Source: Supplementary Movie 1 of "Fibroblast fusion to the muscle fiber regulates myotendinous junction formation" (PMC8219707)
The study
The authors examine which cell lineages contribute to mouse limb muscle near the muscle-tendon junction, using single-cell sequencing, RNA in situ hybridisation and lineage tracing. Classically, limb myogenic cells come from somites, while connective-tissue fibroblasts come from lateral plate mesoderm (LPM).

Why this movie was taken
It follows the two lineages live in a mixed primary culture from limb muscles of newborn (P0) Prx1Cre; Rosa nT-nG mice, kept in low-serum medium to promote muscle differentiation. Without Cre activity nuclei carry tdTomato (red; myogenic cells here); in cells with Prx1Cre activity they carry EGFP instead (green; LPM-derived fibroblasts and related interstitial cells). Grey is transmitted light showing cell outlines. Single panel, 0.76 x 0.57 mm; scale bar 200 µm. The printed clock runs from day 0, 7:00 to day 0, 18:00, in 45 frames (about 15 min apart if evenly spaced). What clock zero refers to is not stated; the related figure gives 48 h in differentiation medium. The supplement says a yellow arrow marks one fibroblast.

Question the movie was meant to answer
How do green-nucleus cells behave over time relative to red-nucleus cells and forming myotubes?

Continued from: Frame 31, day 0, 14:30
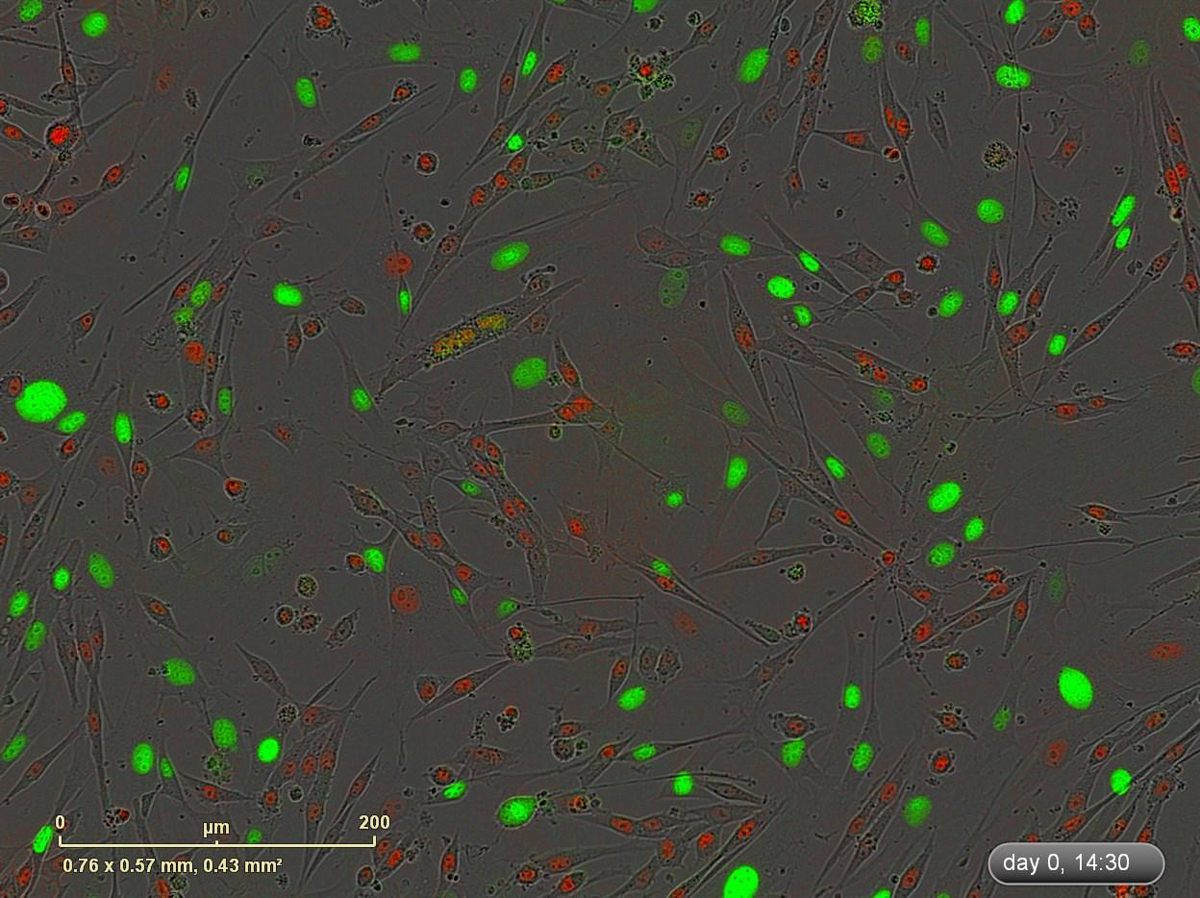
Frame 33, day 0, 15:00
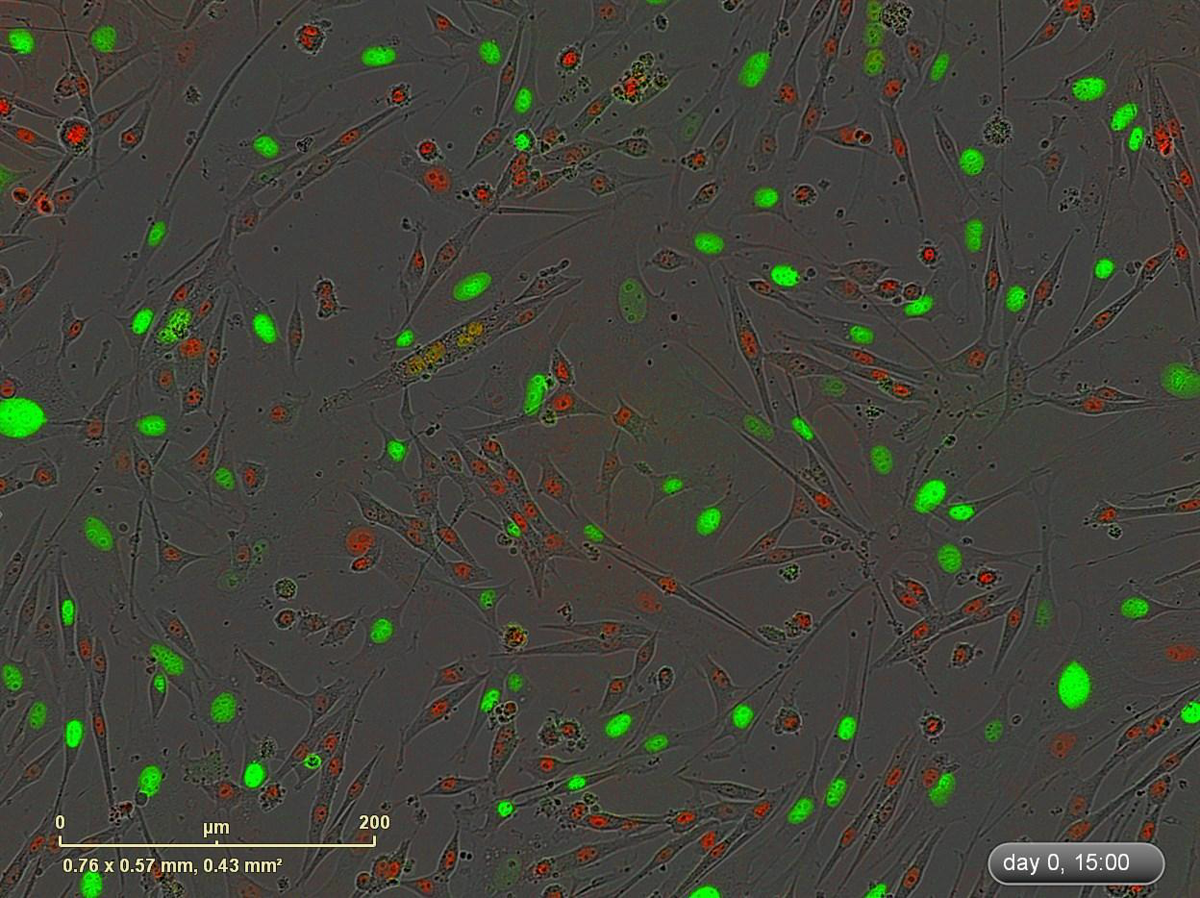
The myotube is stretching rather than moving as a unit, and its mixed-label nuclei are spreading out inside it. Over 30 minutes the leading tip advances roughly 35 µm while the opposite tip stays nearly fixed; the row shifts about 15–20 µm and opens into two groups. Front traction against an anchored rear, plus motor-driven spacing, could explain this. Both reporters remain evident in the separated nuclei, without a strongly EGFP-positive nucleus lying over them, so crowding becomes a weaker explanation and a shared syncytium a stronger one.

Near the top edge, at least three mixed-label nuclei now form a row, possibly a second syncytium with an LPM-derived contribution, though its membranes are unclear.

Unfused EGFP cells still approach the myotube: one crawls about 30 µm toward it, while a smaller nucleus moves about 25 µm to its edge by 14:45, then stops. Left of centre, another leaves a tdTomato neighbour, travelling roughly 45 µm, so that contact was temporary.

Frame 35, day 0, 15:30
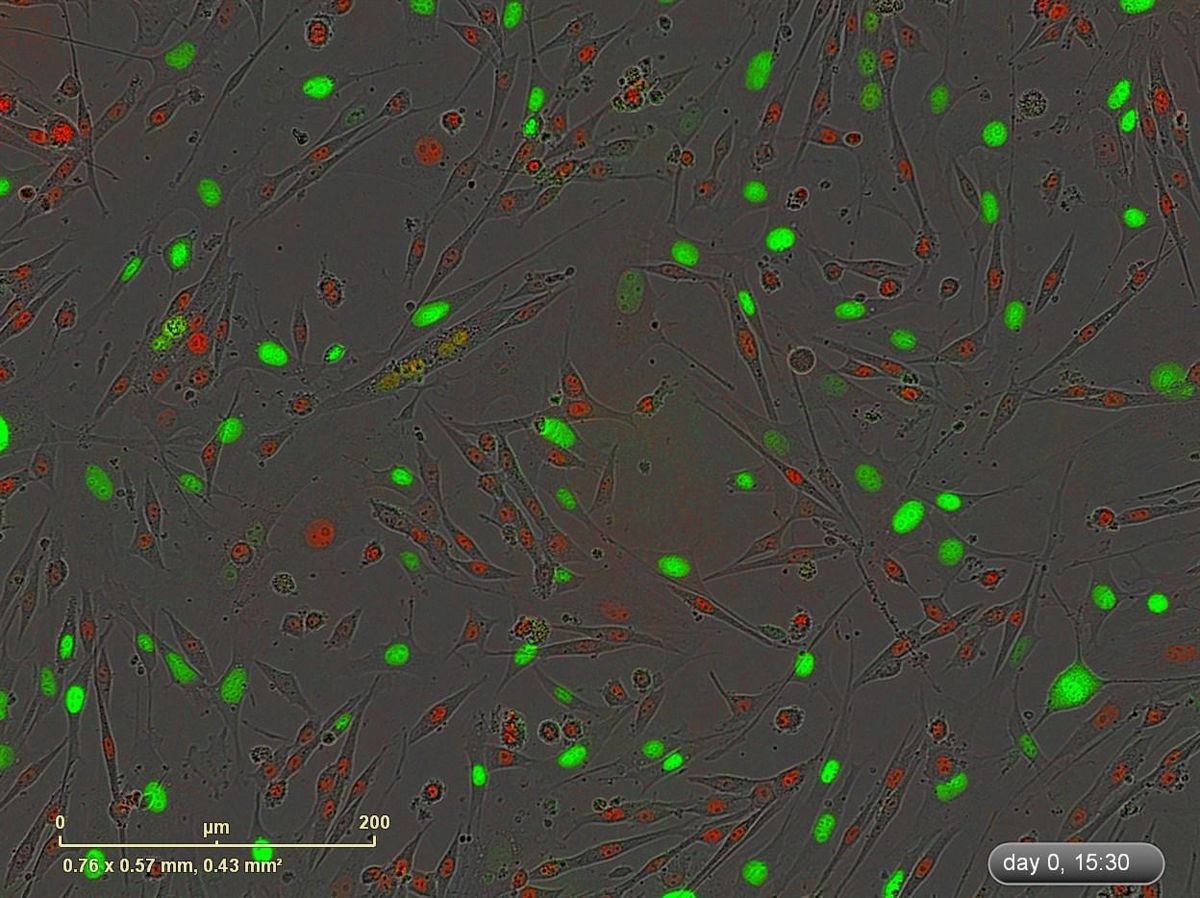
The myotube keeps moving its mixed-label nuclei forward and apart, while its arm's tip stays nearly fixed. The two nuclei nearer the leading end travel about 16–20 µm toward it over 30 minutes and the group behind by about 10–13 µm. Motors acting in shared cytoplasm would fit this unequal movement better than crawling of the whole cell. Both reporters persist at similar levels in both groups, supporting an LPM-derived contribution. The fibre's thin leading process now reaches a rounded tdTomato cell, a possible next fusion partner, although that cell's label is unchanged.

Along the top edge, the second mixed-label row also advances about 20 µm and opens, its gaps widening by about 5–10 µm. Its nuclei remain in line, which modestly favours another syncytium.

Contact still does not commit neighbours to fuse. The small EGFP-positive cell that had stopped at the myotube moves about 45 µm away and looks granular, perhaps stressed. A larger one slides roughly 30 µm along the fibre's flank, keeping its strong EGFP-only label.

At lower right, EGFP spreads through a very bright cell by 15:30, possibly as it enters mitosis, although it has not yet rounded.

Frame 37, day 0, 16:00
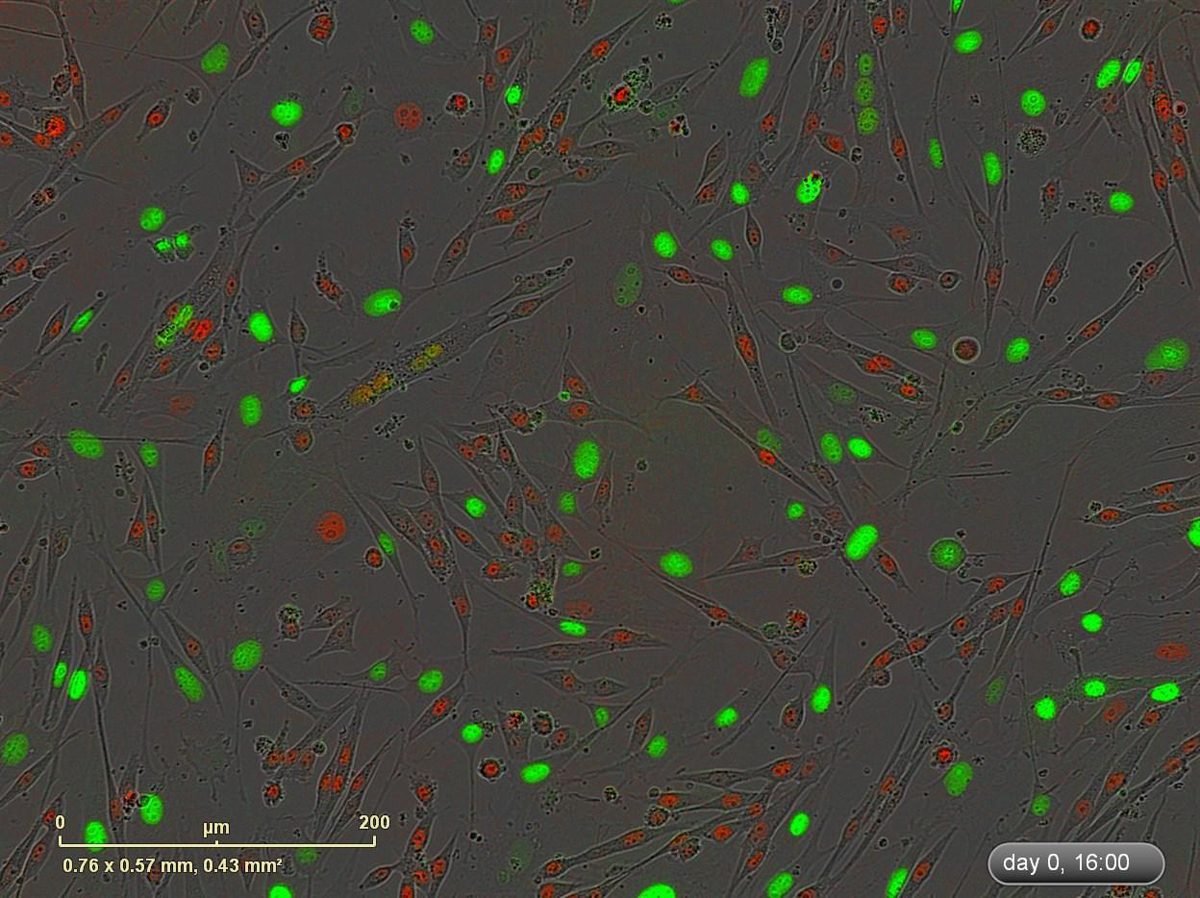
The myotube now moves its mixed-label nuclei together, rather than spacing them, while both its tips stay nearly fixed. Both groups travel about 20 µm toward the same tip over 30 minutes, at a fairly steady pace, so the rear group no longer lags. Motors pulling on microtubules in shared cytoplasm fit better than crawling of the whole fibre, and both reporters persist in every group. The strongly EGFP-positive cell on the flank instead crawls about 30 µm off and stays EGFP-only.

Along the top edge, three weakly EGFP-positive nuclei also advance in line. The rear one gains most, leaving them evenly spaced about 18 µm apart, which strengthens the case for a second syncytium. Their EGFP-dominated label suggests a larger LPM-derived share, though membranes stay unresolved.

EGFP cells keep cycling: the very bright cell at lower right divides by 15:45 and its daughters separate, another nearby rounds up with label spread, and one at upper left forms two condensed masses, probably late mitosis.

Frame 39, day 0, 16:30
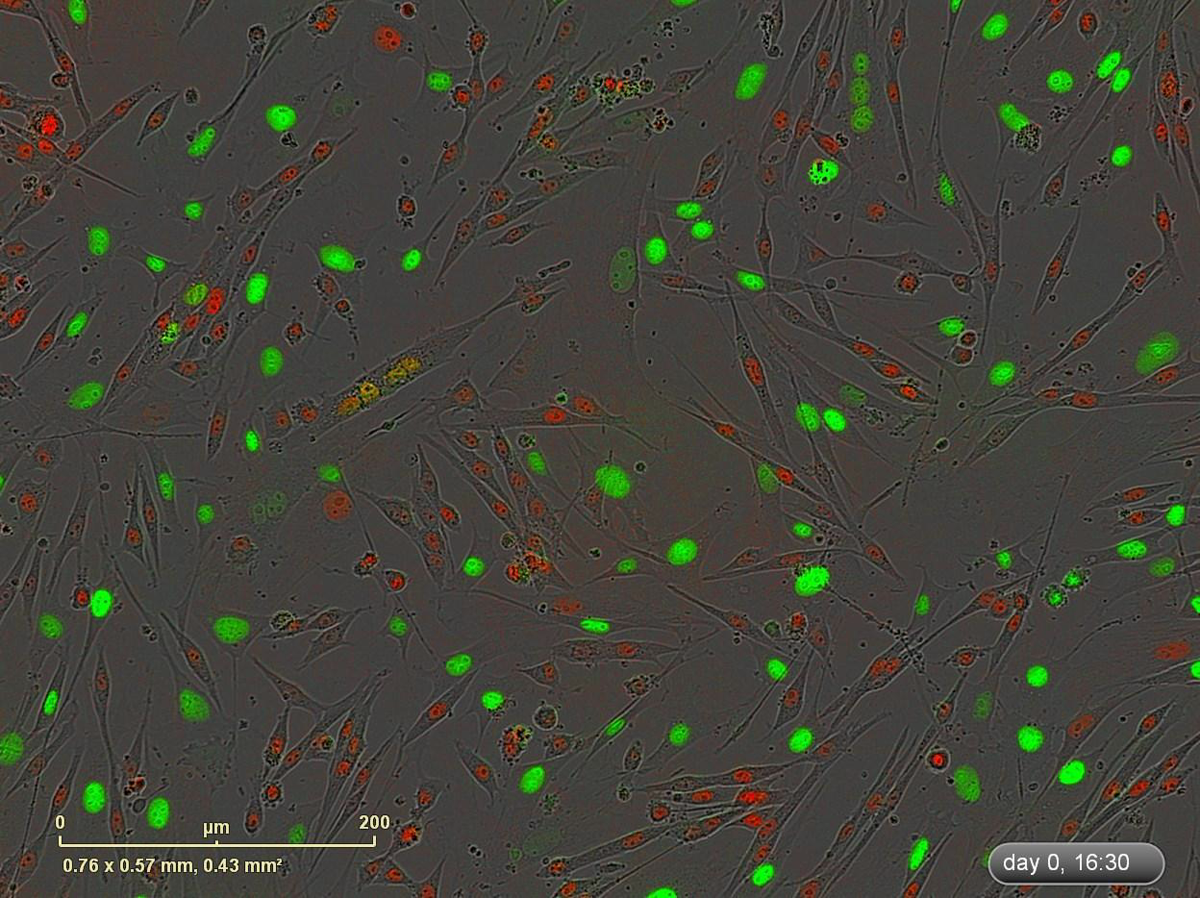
The myotube is gathering its mixed-label nuclei again, slowly reversing the earlier separation into two groups. The rear pair travels about 14–16 µm toward the leading end at a steady pace, while the front pair advances only about 10 µm, so the gap between groups shrinks from about 27 to 22 µm. The narrow arm hardly moves, so transport by motors in shared cytoplasm remains the likeliest cause. All four nuclei carry both reporters at similar levels, as expected if a syncytium containing an LPM-derived genome supplies them all. The three nuclei near the top edge keep their order and spacing and have stopped advancing.

Unfused cells of both lineages still divide. One rounded EGFP cell at the right yields daughters that move about 60 µm apart, its neighbour rounds and divides by 16:30, and the two condensed masses at upper left become separate daughters, confirming mitosis. A rounded tdTomato cell at the right also becomes a pair, so some myogenic cells are still cycling.

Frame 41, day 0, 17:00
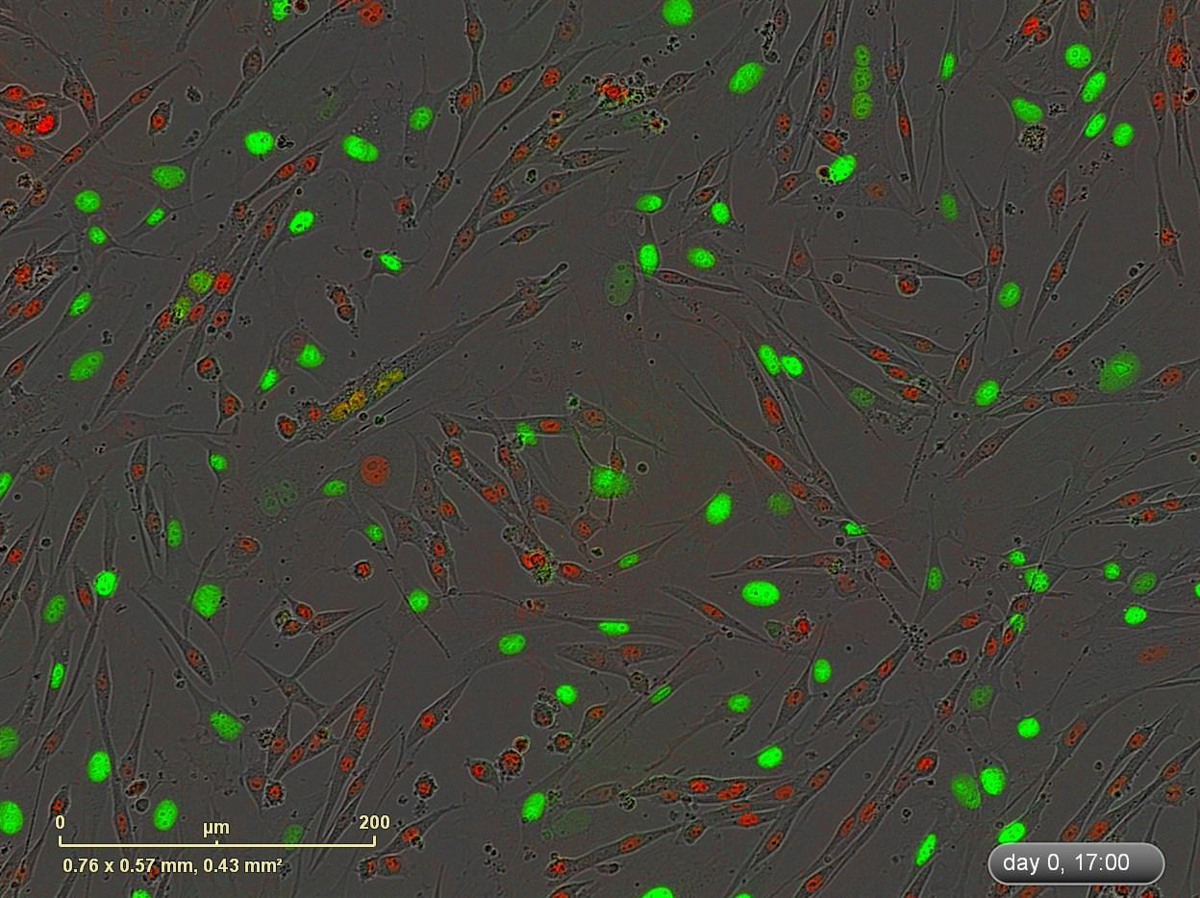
The myotube keeps gathering its mixed-label nuclei toward the leading end, but more slowly. The rear nuclei travel about 11–13 µm and the front ones about 9 µm, shortening the row only slightly, from roughly 48 to 44 µm between its outer nuclei, while the narrow arm stays extended. Motors in shared cytoplasm remain the likeliest cause, and both reporters persist, supporting an LPM-derived contribution. Near the top edge, the three EGFP-dominated nuclei now slip back about 5–9 µm, reversing their earlier advance in unchanged order.

At upper left, the long-lived mixed-label pair lies within a tdTomato bundle. Its two EGFP-rich nuclei had parted to about 30 µm and now close to about 20 µm, the rear one moving faster. A tdTomato-only nucleus beside them moves the same way, so shared cytoplasm or a sliding bundle could explain this.

Other LPM-derived cells still crawl without fusing. One passes the myotube's leading tip, moving about 40 µm and staying EGFP-only. Another travels about 30 µm onto a tdTomato spindle cell, and at lower right an EGFP nucleus newly overlaps a tdTomato bundle; both are contacts, with no evidence yet of shared cytoplasm.

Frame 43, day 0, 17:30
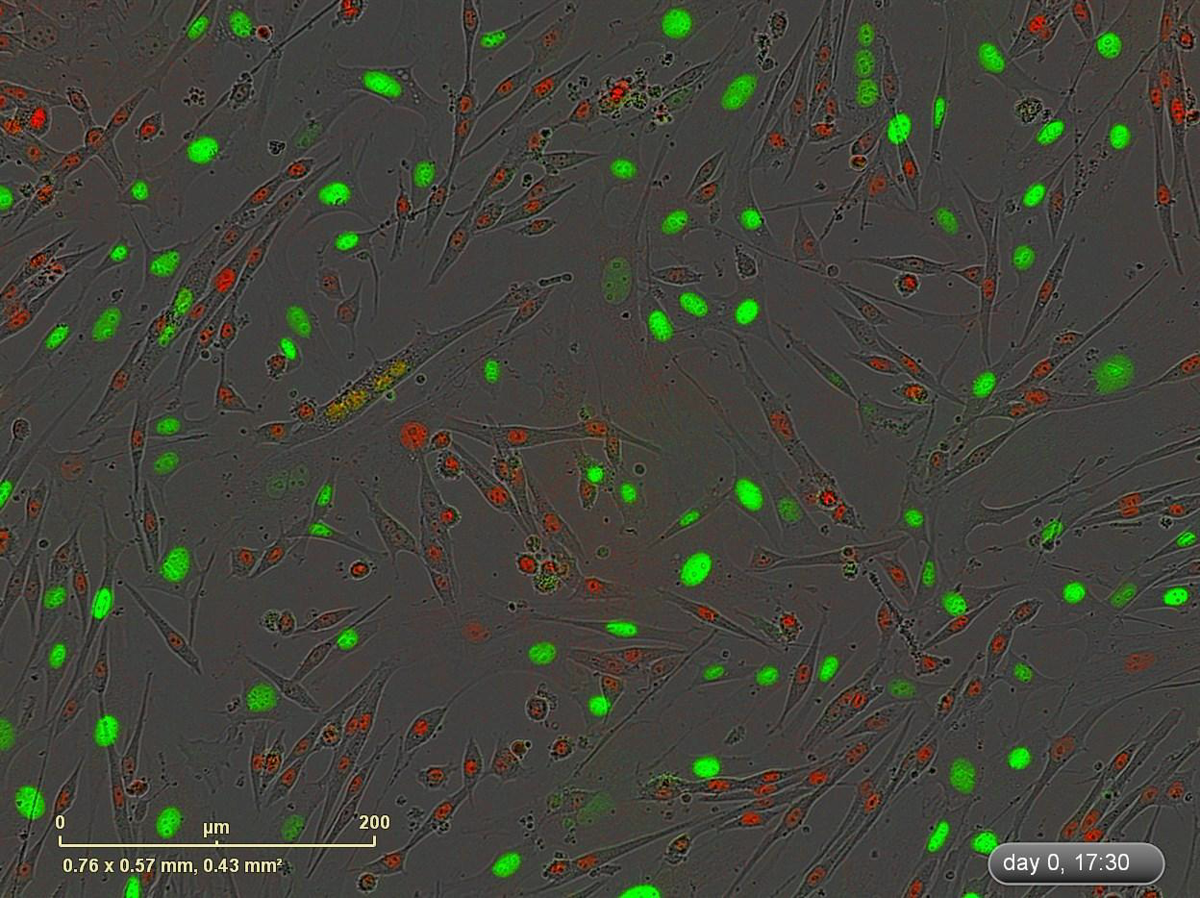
The myotube has nearly stopped moving its nuclei. The four mixed-label nuclei shift only a few micrometres in 30 minutes and the arm stays extended, so motor pulling has probably stalled or become balanced. Both reporters persist in them. Near the top edge, by contrast, the three EGFP-dominated nuclei retreat together by about 9–15 µm in unchanged order.

The upper-left bundle better supports independent transport. Its two EGFP-rich nuclei reverse and travel back about 17–19 µm, mostly after 17:15, while the adjacent tdTomato-only nucleus barely moves. A bundle sliding as one is therefore less likely, although a binucleate mixed-label cell crawling along the bundle could look similar.

Right of centre, a long tdTomato bundle abruptly shortens after 17:15. Its thin processes withdraw, and its nuclei cluster in a granular end. Lost adhesion under contractile tension would explain this, with early death possible. Two EGFP cells at its upper end had already left by 17:15. They move about 45–60 µm in all and spread apart, another temporary contact.

The central EGFP cell with spread label divides, and its two small daughters lie about 25 µm apart by 17:30.

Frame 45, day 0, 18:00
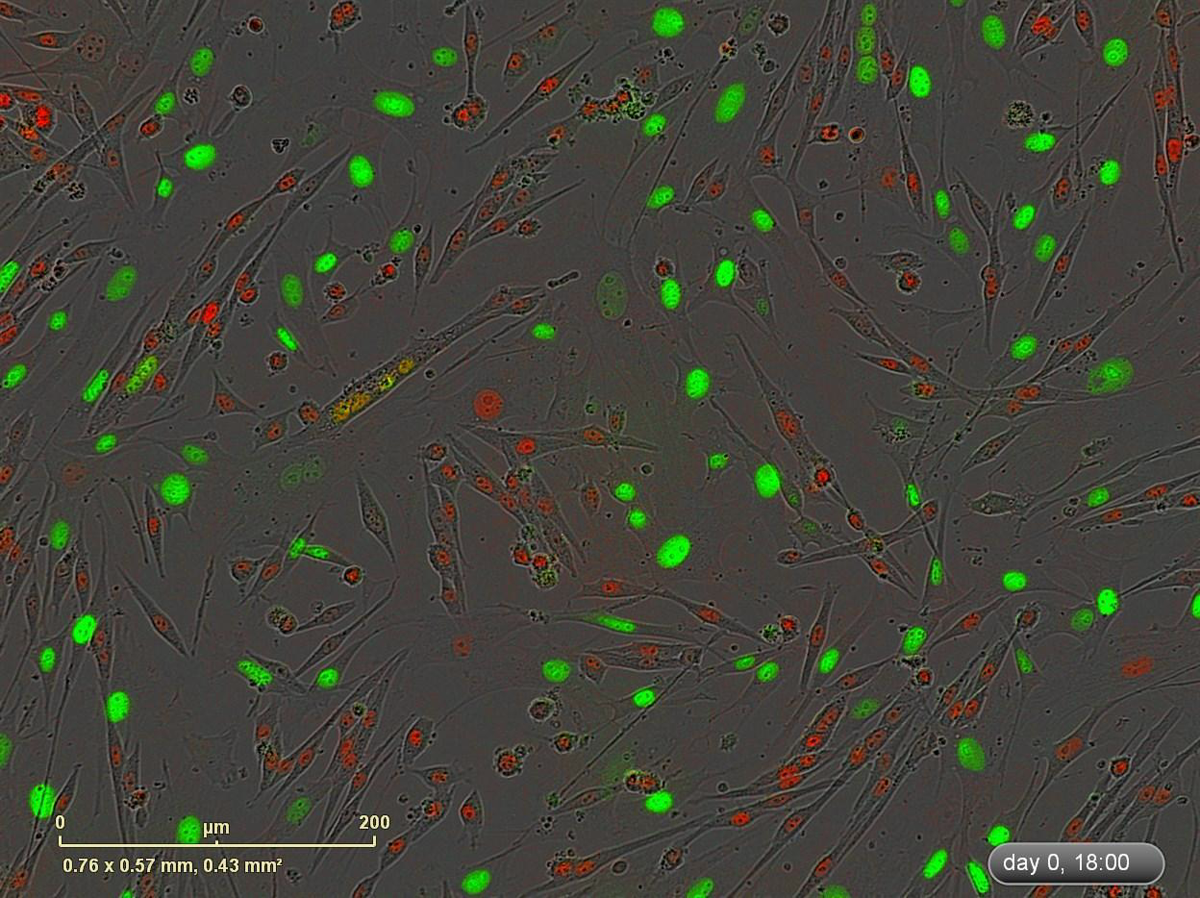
The myotube ends the recording with its mixed-label nuclei parked: they shift only about 2–5 µm, and the arm's tip stays fixed. Their dual label has persisted through hours of gathering and spacing, with EGFP making up roughly 0.4–0.55 of the signal in all four, against about 0.18 in most single tdTomato cells. Shared cytoplasm with an LPM-derived contribution is the best explanation, though membrane opening was never resolved. Near the top edge, the three EGFP-dominated nuclei retreat a further 12–15 µm in unchanged order.

Transport inside the upper-left bundle is now less certain. Its two EGFP-rich, mixed-label nuclei travel roughly 35–50 µm and close up, but a bright tdTomato nucleus moves about 25 µm the same way, and an EGFP-only cell probably crawls about 85 µm alongside. Crawling along the bundle could therefore mimic motor transport.

The shortened tdTomato bundle right of centre re-extends, its clustered nuclei separating from about 11 to 35 µm, so the early death I suggested looks less likely. Most EGFP cells remain single and motile, so incorporation appears limited to a minority.

